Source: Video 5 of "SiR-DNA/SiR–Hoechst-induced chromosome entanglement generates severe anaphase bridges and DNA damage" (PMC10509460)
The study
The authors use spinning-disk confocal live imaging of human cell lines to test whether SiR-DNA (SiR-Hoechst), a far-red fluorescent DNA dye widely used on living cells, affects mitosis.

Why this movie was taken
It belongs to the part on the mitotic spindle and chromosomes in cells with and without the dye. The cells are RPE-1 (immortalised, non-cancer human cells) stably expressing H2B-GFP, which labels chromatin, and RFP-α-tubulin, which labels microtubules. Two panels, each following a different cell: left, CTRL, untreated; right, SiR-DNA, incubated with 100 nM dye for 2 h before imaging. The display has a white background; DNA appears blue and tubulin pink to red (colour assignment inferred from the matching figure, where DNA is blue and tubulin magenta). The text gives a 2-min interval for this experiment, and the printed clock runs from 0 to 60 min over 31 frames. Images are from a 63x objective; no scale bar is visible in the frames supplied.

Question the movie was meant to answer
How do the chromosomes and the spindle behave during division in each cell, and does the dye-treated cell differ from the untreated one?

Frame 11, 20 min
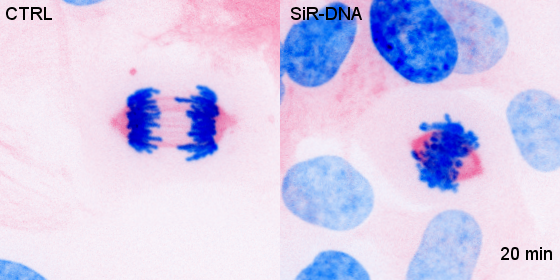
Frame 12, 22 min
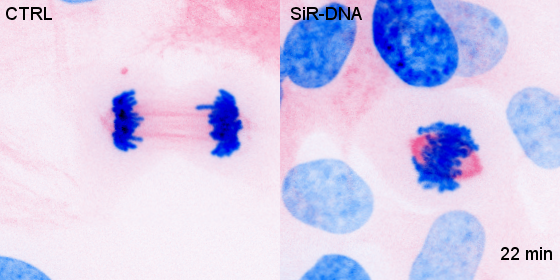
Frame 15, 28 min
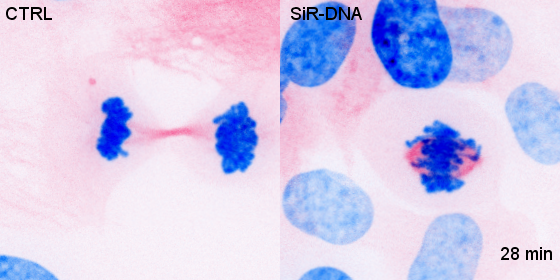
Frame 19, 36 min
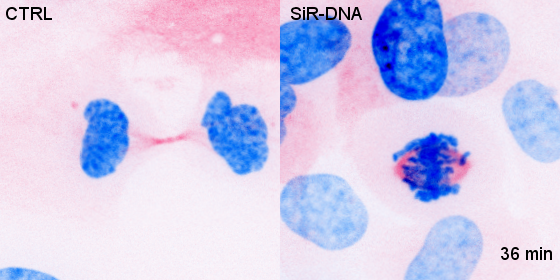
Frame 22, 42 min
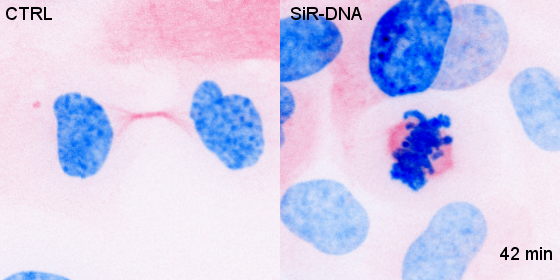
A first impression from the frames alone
Long-lasting threads reach toward both poles, then draw back before the anaphase attempt. Seen: from about 22 to 40 min threads run parallel to the spindle on both sides of a central mass, like two combs. By 42-44 min most are back in a denser plate. The notes favour misaligned chromosomes. Inference: the two-sided pattern could also be pericentromeric chromatin or arms stretched by kinetochores, or chromatids starting to separate by cohesion fatigue. Their return suggests elastic recoil or late attachment correction, and does not favour permanent chromatid scattering. If the dye softens centromeric chromatin, it could lower tension and keep attachments unstable, linking the delay to the later sister-separation failure.

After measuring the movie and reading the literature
Chromosome arms stick out, then tuck in
In one dye-treated dividing cell, chromosome ends poke toward both spindle poles for about 20 minutes and mostly vanish into the plate as anaphase begins; they are probably ordinary chromosome arms, though centromeres were not marked in this cell.

What could not be tested comes first: no centromere is marked in this cell, so what the threads are is inferred.

What is seen is real. In the one treated RPE-1 cell, chromatin threads project to both sides of the plate; the thin share of DNA area rises from about 0.07 in frames 8-10 to 0.14 in frames 13-19. Yet untreated RPE-1 metaphase plates show the same share in both pairs measured. The one U2OS pair differs: 0.08-0.15 with dye, 0.02-0.06 without. So an effect of dye on the amount is unsupported in RPE-1 and open in U2OS.

The first reader thought of stretched pericentromeres, early chromatid separation and elastic recoil. Figure S2 points to arms. There, one treated U2OS cell with similar threads has its CENP-A in a narrow central band and none on the long threads, which disappear as centromeres separate. It is a single cell in another line, presented for its centromere-containing bridges. Left and right threads in our cell do not mirror each other on average, though several single frames score high and the positive control was synthetic.

The return is gradual. The plate narrows from 53 to 46 px at frame 22, but thin projections drop to 0.05 only at frame 24, and increase again later. Over the same frames the spindle rounds up, grows astral fibres and then loses tubulin. The start comes about two frames before the authors' apparent zero, so it lies at the edge of anaphase. V1 and V6 treated cells lose projections at the same point, making 3 of 3 measured. Recoil or late correction is not needed, but is not directly excluded, and whether arms compact or are passed by outgoing kinetochores is untested. Tilt may exaggerate frame 22.

A rod near the right pole in frames 13-19 may be an uncongressed chromosome, which could help explain over 40 min in mitosis against the paper's 24 +/- 5. The deepening equatorial tubulin dip is compatible with some sister separation, and the saturated core hides any, so cohesion fatigue is unlikely but not excluded. One atypical cell cannot tie dye to delay or delay to bridge formation; the authors saw no significant problem before anaphase.

Nearest record: the source's own Figure S2, pictured but not described. What remains is a measured description of one cell, so interest is low.

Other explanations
(a) Stretched pericentromeric chromatin led by kinetochores: about 0.06. Predicts CENP-A at thread tips; Figure S2 is against it, in another line.
(b) Cohesion fatigue, early chromatid separation: about 0.07. The plate core looks continuous and threads return, but the saturated core hides sister separation, so it is not excluded. The equatorial tubulin dip deepens (0.35-0.43 to 0.28-0.32 of pole level), which could fit sisters moving apart, but its width hardly changes.
(c) Threads mostly uncongressed chromosomes: about 0.12. A separate rod lies near the right pole in frames 13-19, and the long metaphase fits a few of these. V6 has one clear polar chromosome that joins the plate by frame 14. Needs checkpoint or kinetochore marking; not available.
(d) Optical: tilt at frame 22 exaggerating the draw-back. May contribute to that frame; does not explain frame 24, V1 or V6.

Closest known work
Nearest: PMC10509460 (source, opened), Figure S2. Same: threads, central CENP-A, disappearance as anaphase starts. Different: U2OS, one cell, not discussed. Left as new: only the quantified course in one RPE-1 cell and the comparison with untreated cells.
PMC3149067 (opened, passages): extended metaphase leads to hyper-stretched sisters and scattering. Same: long metaphase. Different: no lasting scattering seen here.
PMC9302971 (opened, passages): KIF22/Kid pushes arms from the poles and is switched off at anaphase. Background on arm forces; the passages read do not report this behaviour.
PMC5962532 (abstract only): dye causes DNA damage responses and G2 arrest.
PMC6359495 (abstract only): Kid loss delays alignment.
No searched paper was found that describes arm threads tucking in at anaphase onset; seven searches, not exhaustive.

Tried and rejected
Counting DNA segments at a fixed distance: too noisy. First mirror test lacked a positive control; repeated with a synthetic one. No real mirrored case, such as untreated anaphase, was scored. V3 treated mask captured a neighbouring nucleus. Tubulin axis fails at frame 23. Claim in my first version that the amount is never dye-dependent was narrowed, because V6 goes against it.

